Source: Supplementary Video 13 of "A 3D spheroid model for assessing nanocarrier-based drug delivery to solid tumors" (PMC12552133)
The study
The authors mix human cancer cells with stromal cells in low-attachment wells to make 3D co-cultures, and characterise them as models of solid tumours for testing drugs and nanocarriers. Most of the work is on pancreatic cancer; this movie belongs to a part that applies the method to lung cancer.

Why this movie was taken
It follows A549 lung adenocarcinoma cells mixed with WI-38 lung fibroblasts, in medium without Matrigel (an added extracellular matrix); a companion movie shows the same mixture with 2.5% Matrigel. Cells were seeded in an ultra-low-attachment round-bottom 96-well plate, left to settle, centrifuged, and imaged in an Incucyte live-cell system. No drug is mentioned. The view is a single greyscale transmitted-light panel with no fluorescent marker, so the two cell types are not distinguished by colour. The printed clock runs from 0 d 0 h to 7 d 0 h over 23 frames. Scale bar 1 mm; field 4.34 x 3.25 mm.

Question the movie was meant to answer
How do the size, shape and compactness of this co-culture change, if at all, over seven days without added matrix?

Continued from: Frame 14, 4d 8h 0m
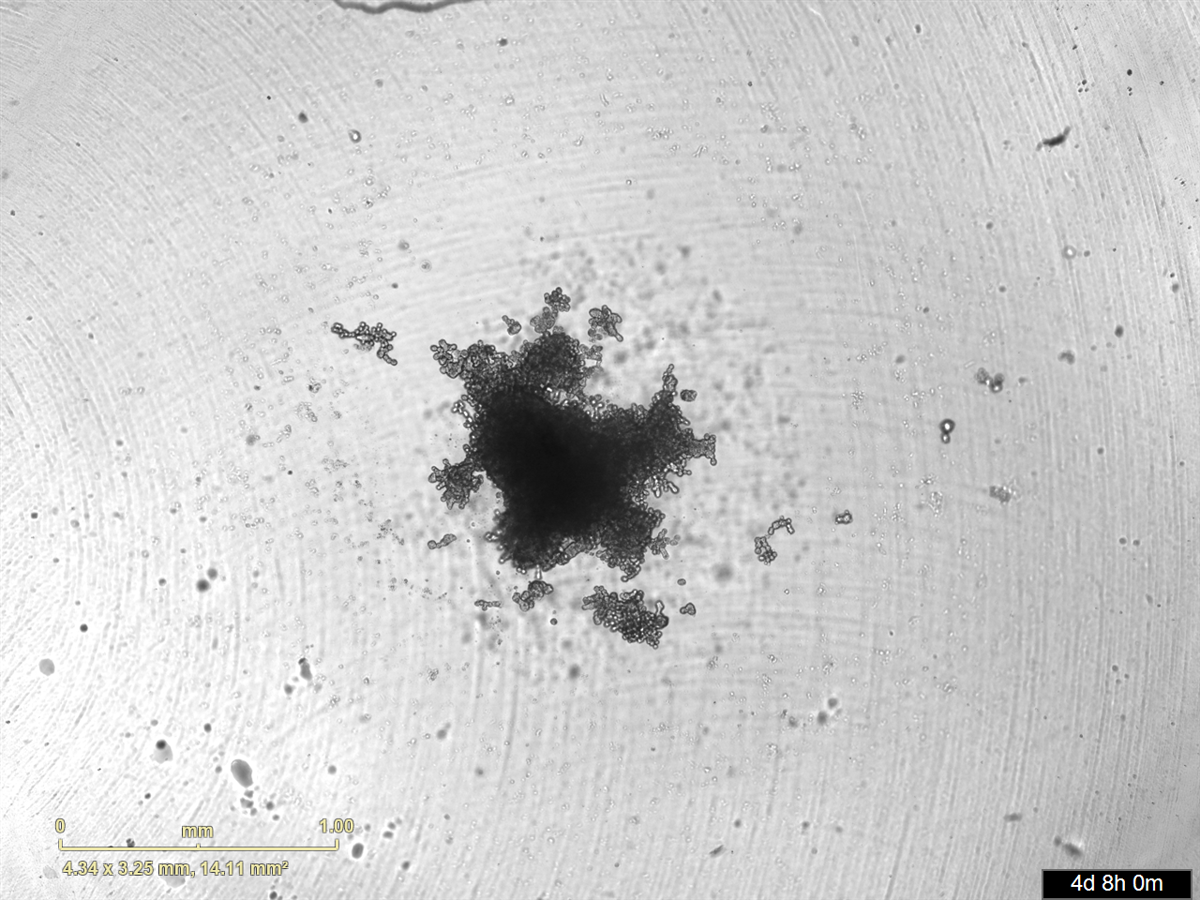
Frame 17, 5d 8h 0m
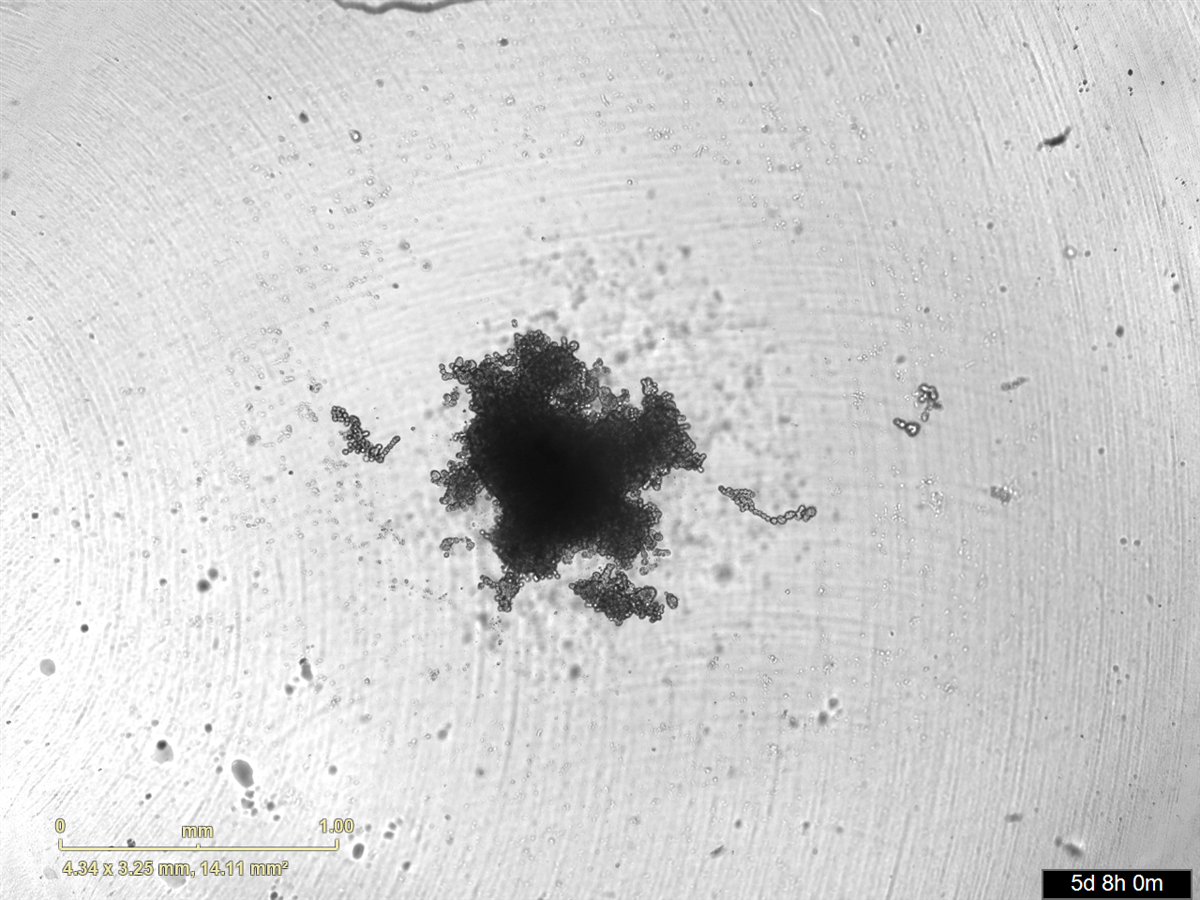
The main aggregate is now blunting its arms as well as capturing neighbours, so rounding has begun to catch up locally. The uppermost cluster first touched the upper arm, then sank into it, leaving a shorter, broader lobe. The second upper cluster reached the neighbouring notch, where its cells now partly fill the gap. Adhesion and cortical tension probably drive this infilling by reducing exposed surface. The small cluster linked to the lower lobe was taken up, and a neighbouring file probably supplied the new foot there. The larger bottom clump turned and closed to within a narrow gap, though fusion is not clear.

The right-hand cluster stretched into a single file and apparently joined a smaller group farther out, so remaining cells also recruit each other. The upper-left cluster moved roughly a third of a millimetre, but mostly around the body, which weakens simple inward drift as the only transport; medium flow, crawling or local well shape could contribute.

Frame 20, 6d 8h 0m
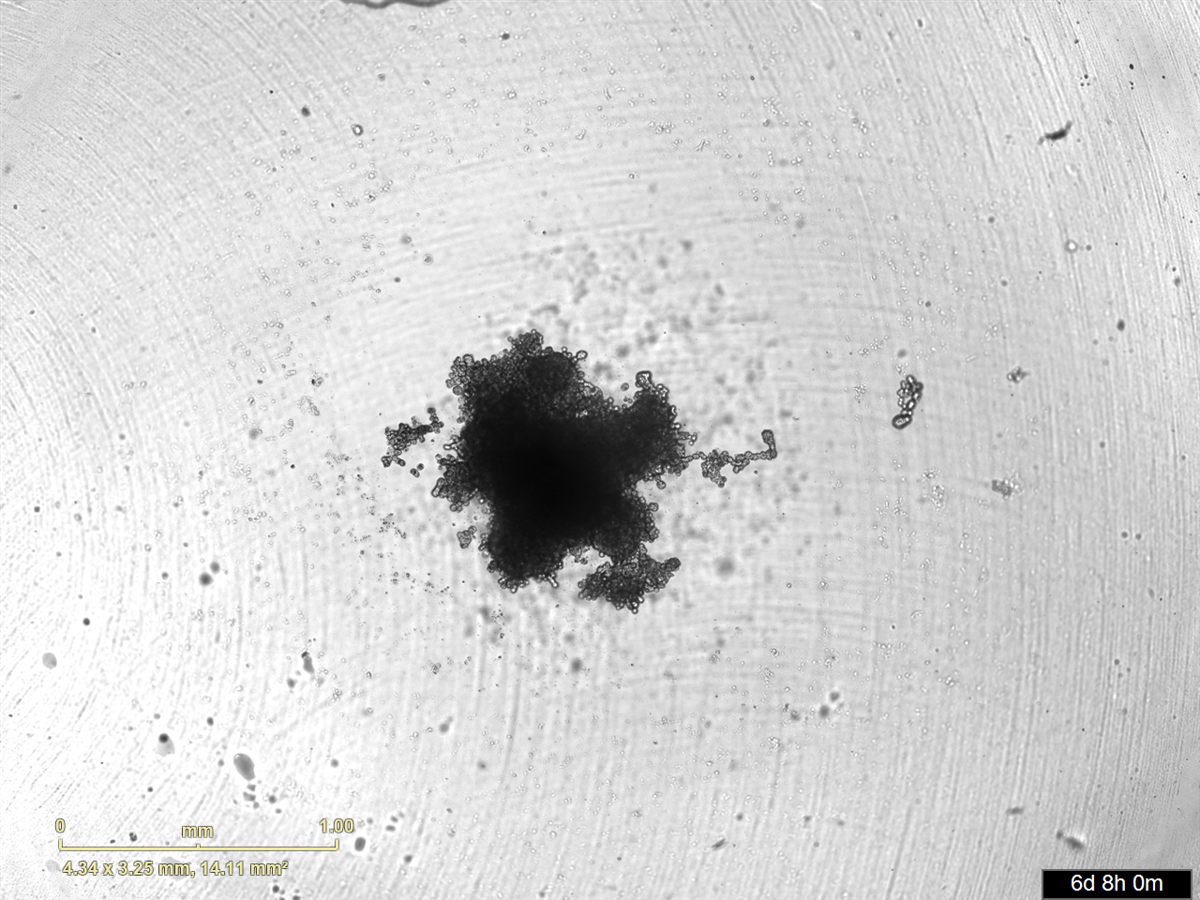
The co-culture is still taking in its last sizeable neighbours while smoothing older joins, but it has not become a sphere. The bottom clump touched the lower-right lobe within the first eight hours, then held on through a cellular neck with an open notch beside it, so it is captured but not yet absorbed. The lower lobe's foot was pulled in early, and the notch between the upper arms closed and then darkened. Both fit continued adhesion and cortical tension, with cells probably packing deeper there.

The right-hand file drew nearer and, in the last eight hours, gained a thin link to the right arm. The upper-left cluster first turned and loosened into pieces, then moved about 0.2 mm toward the left flank without clear contact, so its earlier sideways path was only a detour. Far out, two small groups joined into one short cluster.

The body still spans about 0.9 mm with rounded marginal cells, suggesting that without added matrix, its tension remains too weak to erase the lobes quickly.

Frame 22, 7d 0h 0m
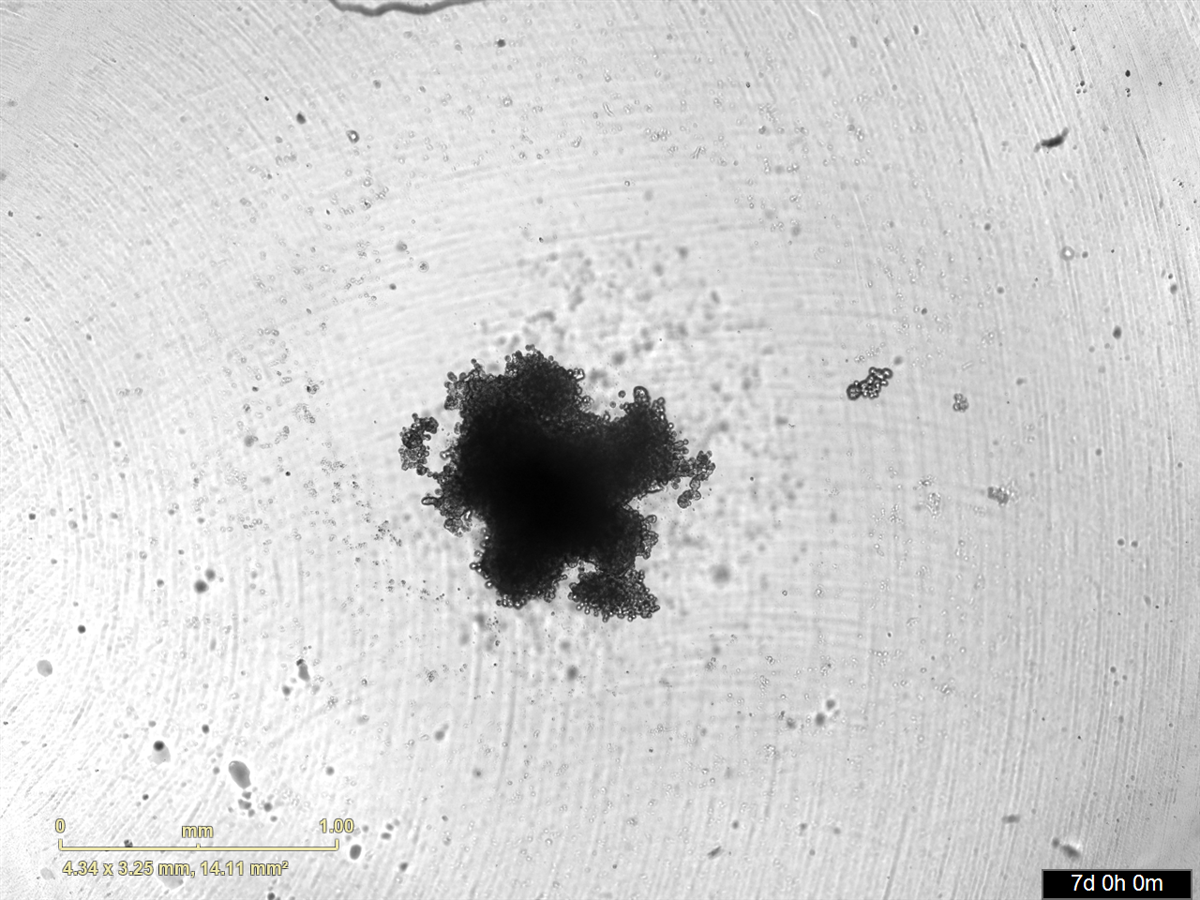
The co-culture ends the week still drawing in attached cells. The right-hand file shows this best: once linked to the right arm, it swung round and shortened over eight hours, then pulled up into a short hooked stub. Retraction after attachment fits actomyosin tension acting through cell contacts, though medium flow could have caused the swing. The left cluster opened into a loop, one end reaching the left flank, then gathered close beside it. The bottom clump drew in its projection and sits tighter under the lower-right lobe, but a cleft remains.

Farther out, the right-hand cluster shed a small piece, regained it and moved about 0.15 mm, partly sideways, while a smaller cluster beyond it came about 0.2 mm inward. Even clusters more than a millimetre from the centre are therefore still converging without a visible bridge.

Over seven days, the 1.5 mm disc has become a dense, lobed aggregate roughly 1 mm across. Without added matrix, these cells cohere and thicken, but do not round into a smooth spheroid. In the companion well with 2.5% Matrigel the same mixture was already a single compact, nearly round body at 8 h, so the missing matrix is the likely reason, although one well of each cannot prove it.

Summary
Without an adhesive substrate, A549 cells and WI-38 fibroblasts had to build a tissue from contacts with each other. Gathered at 0 h into a loose disc 1.5–1.6 mm across, they broke up by 8 h into a network of clumps with cell-free gaps, as expected if cells bind each other more strongly than the surface. By 16 h the connected centre had contracted to about 0.8 mm, and by 1 d to about 0.7 mm, stranding clumps around the old margin. Adhesion and actomyosin tension probably drove this, with fibroblasts perhaps supplying much of the pull. From then until about 5 d, the outline grew mainly by capturing outlying clusters, some through cellular links and others without visible ones; some links failed. The area covered by body and nearby clusters together stayed at about 0.65–0.7 mm² from 1 d 8 h to 7 d, so the body's spread matches what it took in. The core meanwhile kept darkening to the end, so cells were probably stacking deeper, packing tighter or dividing. From 5 d the aggregate blunted some arms and filled notches, yet at 7 d it remained lobed, with rounded cells along its margin.

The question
The co-culture becomes much smaller in outline and denser, but not spherical. The 1.5–1.6 mm disc at 0 h contracts to a main body of about 0.7 mm by 1 d, which then grows by recruitment to a lobed aggregate roughly 1 mm across at 7 d. Its core darkens gradually, from about 38% of background brightness at 1 d to 34% at 2 d 8 h, 22% at 5 d 8 h and 15% at 7 d, with some frame-to-frame fluctuation. Arms and clefts persist at 7 d.

The movie answers size and shape clearly for this one well. It answers compactness partly, because darkness reflects thickness as well as packing. In the companion well with 2.5% Matrigel, a similar starting layer became one compact, nearly round body of about 0.65 mm by 8 h, tightened to about 0.55 mm by 1 d and grew to about 0.7 mm by 7 d with no clusters visibly joining. Added matrix therefore probably explains the early gathering and rounding, but replicate wells are needed. The companion's later growth suggests that division contributes here too, though it is not resolved.

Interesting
1. The core darkened while the margin kept rounded cells, arms and files. Contractile fibroblasts may be concentrated in the core, with weakly cohesive A549 cells outside. This is a guess, since the cells are unlabelled, and other work cuts against it: A549 with SV-80 fibroblasts made tight, smooth spheroids with the fibroblasts mainly near the surface [PMC3963897]. Fibroblast number or type, or too little matrix of their own, could explain the difference. Test it by labelling each type, sectioning, staining fibronectin, and comparing A549-only and WI-38-only aggregates.

2. Clusters several hundred micrometres away moved inward without visible bridges, though one travelled mostly sideways. The movement is clear; its cause is not. Drift down the curved well, medium flow, crawling or unseen protrusions are all possible. Test it with inert beads, frequent imaging, and a myosin or actin inhibitor.

3. Some rim clumps opened into files of cells by 2 d 8 h, and the right-hand file later attached and shortened to a hooked stub. Daughters staying attached could make files, and tension could retract them. I am confident of the shape changes, but not of either mechanism. Test it with nuclear tracking, division blockade, and blebbistatin added after attachment.

